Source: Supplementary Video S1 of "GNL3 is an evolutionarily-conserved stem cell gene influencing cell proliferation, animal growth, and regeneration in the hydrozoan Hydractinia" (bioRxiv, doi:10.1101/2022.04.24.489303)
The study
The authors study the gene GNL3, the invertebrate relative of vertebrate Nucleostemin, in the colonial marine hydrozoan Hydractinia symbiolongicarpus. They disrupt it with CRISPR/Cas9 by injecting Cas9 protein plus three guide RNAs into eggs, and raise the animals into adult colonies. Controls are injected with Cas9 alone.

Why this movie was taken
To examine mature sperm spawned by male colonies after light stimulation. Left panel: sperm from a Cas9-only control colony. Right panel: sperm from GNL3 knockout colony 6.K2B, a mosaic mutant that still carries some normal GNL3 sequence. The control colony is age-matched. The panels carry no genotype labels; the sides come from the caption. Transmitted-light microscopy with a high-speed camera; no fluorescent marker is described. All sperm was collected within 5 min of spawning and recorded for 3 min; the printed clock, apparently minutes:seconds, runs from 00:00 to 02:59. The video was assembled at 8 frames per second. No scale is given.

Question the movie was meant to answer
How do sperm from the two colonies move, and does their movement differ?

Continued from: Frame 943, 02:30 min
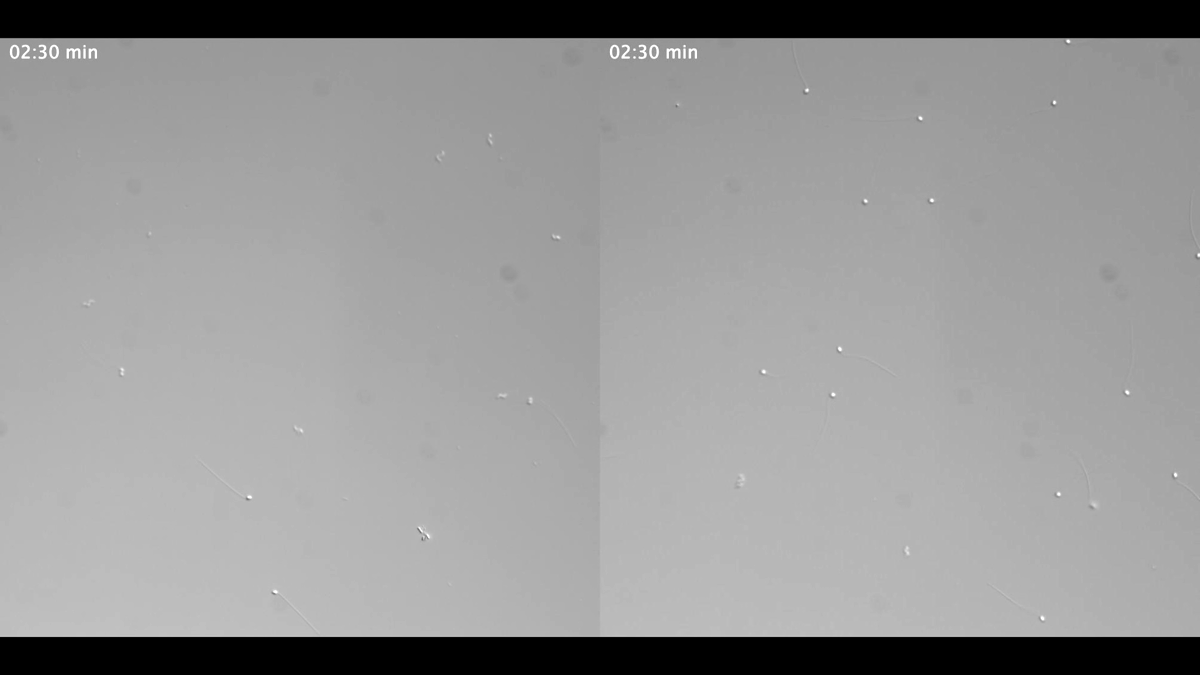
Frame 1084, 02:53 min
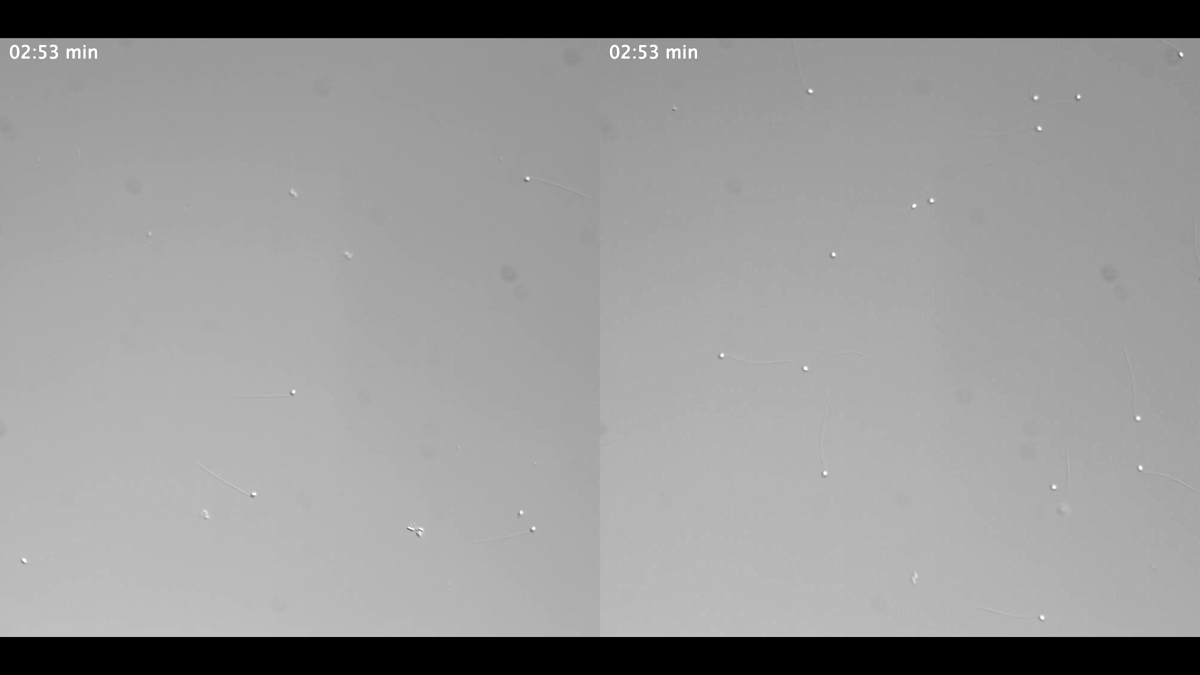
The difference in sustained beating persists, but slow or stopped control sperm have become more common: about one at a time was crisp until 02:20, four to six since about 02:34, and six at 02:53, while three others and the tethered cell remain blurred. Most control cells in focus still swim fast through much of this interval, so vigorous and quiet cells now coexist. Declining energy or adhesion to the glass could explain it, but cells settling into focus may inflate the count. One control holds position throughout and another arrests by 02:38 and stays. A third pauses between 02:37 and 02:41, then swims on. The trackable cell also alternates halts with short hops.

Knockout sperm mainly continue their weak, directed creep. An upper one covers somewhat over one and a half tail lengths with its tail trailing, while the central one covers about one on a different heading. A lower-central sperm makes a head-led reversal from about 02:37, advances most by 02:41, then slows sharply, again fitting brief power without sustained beating. Another sperm gradually comes into focus beside an attached head, so some apparently quiet cells probably arrive by settling. Blurred, faster sperm still appear in most views.

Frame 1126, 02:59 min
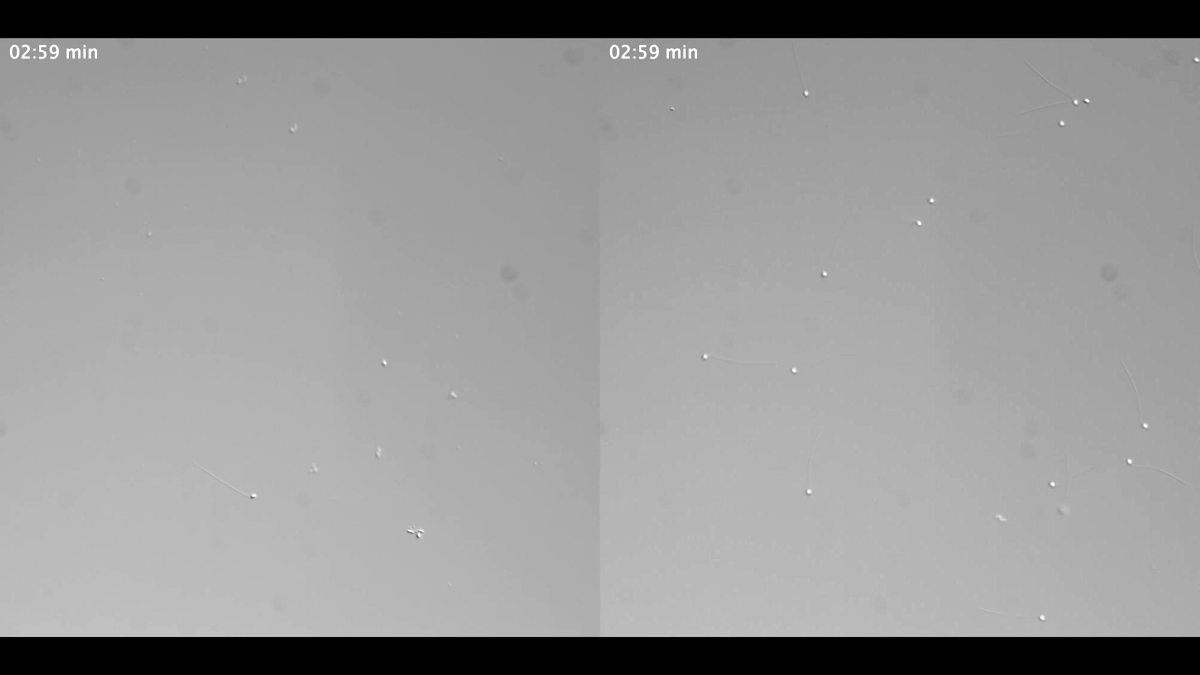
Several halted control sperm resume swimming, so the slow group thins: about five or six crisp heads at 02:53 become two or three by 02:59. One that had held its place for almost 20 s is there until 02:56 and gone by 02:57, fitting a paused or adhering cell that resumes beating. Another slow control curves across the right side, tail trailing, and leaves the field by 02:59. The trackable cell advances about one and a half tail lengths in 6 s. Resumption argues against irreversible exhaustion in these cells, but a few seconds cannot show that the late rise in slow controls has ended, since part of the fall comes from cells leaving view. One arrested cell and the tethered beater stay put.

Most knockout sperm cover less than half a tail length in that time, in different directions. One at upper right makes a brief burst, moving nearly half a tail length between 02:54 and 02:55, then nearly stops beside a neighbour. This again suggests axonemes that can produce power but rarely sustain it.

Overall, knockout-colony sperm have tails and some swim, but sustained propulsion is much rarer. Visible tails are about as long as in resting controls, so gross shortening does not explain it. Faulty sperm maturation or energy supply could; this single mosaic colony cannot distinguish them.

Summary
*Hydractinia* sperm swim by bending a single flagellum; in animal sperm generally, ATP-powered dynein drives this. At 00:00 most control heads are blurred or doubled by motion and several knockout heads are crisp. By 00:02 the control cells have redistributed, while most knockout sperm have barely moved. Many knockout sperm creep head first in different directions, so currents alone do not explain their motion; a typical one needs over half a minute to cover one tail length. Creeping is interrupted by head-led U-turns (00:34–00:37, 00:55–00:59, 01:38–01:42, 01:57–01:58) and short kicks (02:07, 02:54), after which the cells return to creeping or stop. During the first minute several knockout heads sharpen from blurs, so slow cells gather in the focal plane. A fast knockout minority flashes mainly near the lower-left edge at first and is more frequent and widespread from about 02:05. Controls also vary: some halt for seconds and swim on, and one, probably tethered, sharpens into focus by about 01:40 and keeps beating to the end. Slow or stopped controls rise from about one to five or six after about 02:30 and thin to two or three by 02:59.

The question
The movie answers clearly for these two samples: most control sperm swim fast, whereas most knockout-colony sperm creep, drift or stay put. Cells fast enough to change place within half a second number about six to nine at a time in the control but about 0.4 in the knockout for the first two minutes, then about one. The difference is one of proportion, since slow controls and fast knockout sperm both occur.

It only partly answers whether GNL3 loss is responsible. There is one colony per condition, individual sperm genotypes are unknown, and adhesion and settling affect the count. The movie cannot show the mechanism.

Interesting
1. Knockout sperm can bend sharply but rarely keep beating. The upper sperm that nearly stops, kicks once at 02:07 and then travels faster shows that a quiet axoneme can be restarted. A fault in activation is one guess: in a coral, alkalinisation of the sperm interior switches on motility through soluble adenylyl cyclase and protein kinase A (PMC10394420). Limited energy is another. Confidence is high for the turns and kicks, low for the cause. Raising sperm pH or cAMP, measuring ATP, beat-frequency analysis and electron microscopy of axonemes and mitochondria would test this.

2. Knockout motility is mixed, with a creeping majority and a fast minority. Mosaicism could cause this, but in many animals developing germ cells share cytoplasm, so a sperm's behaviour may not match its own genotype. The mixture is clear; its cause is a guess. Sorting sperm by motility and sequencing GNL3, or testing sperm from non-mosaic mutants, would help.

3. Crisp knockout heads rise from about five to about twelve within the first minute, then stay level, whereas crisp controls stay near one until about 02:20 and rise late. Sperm that do not swim may settle onto the glass and accumulate where they are easiest to see, exaggerating the contrast. *Hydractinia* eggs are nearly neutrally buoyant, and sperm buoyancy has been proposed to matter for meeting them (PMC9903204), so weak swimmers could also be lost from the water column. Confidence is moderate for accumulation in focus, low for its meaning. Imaging several depths, with non-stick glass and immobilised control sperm, would test this.

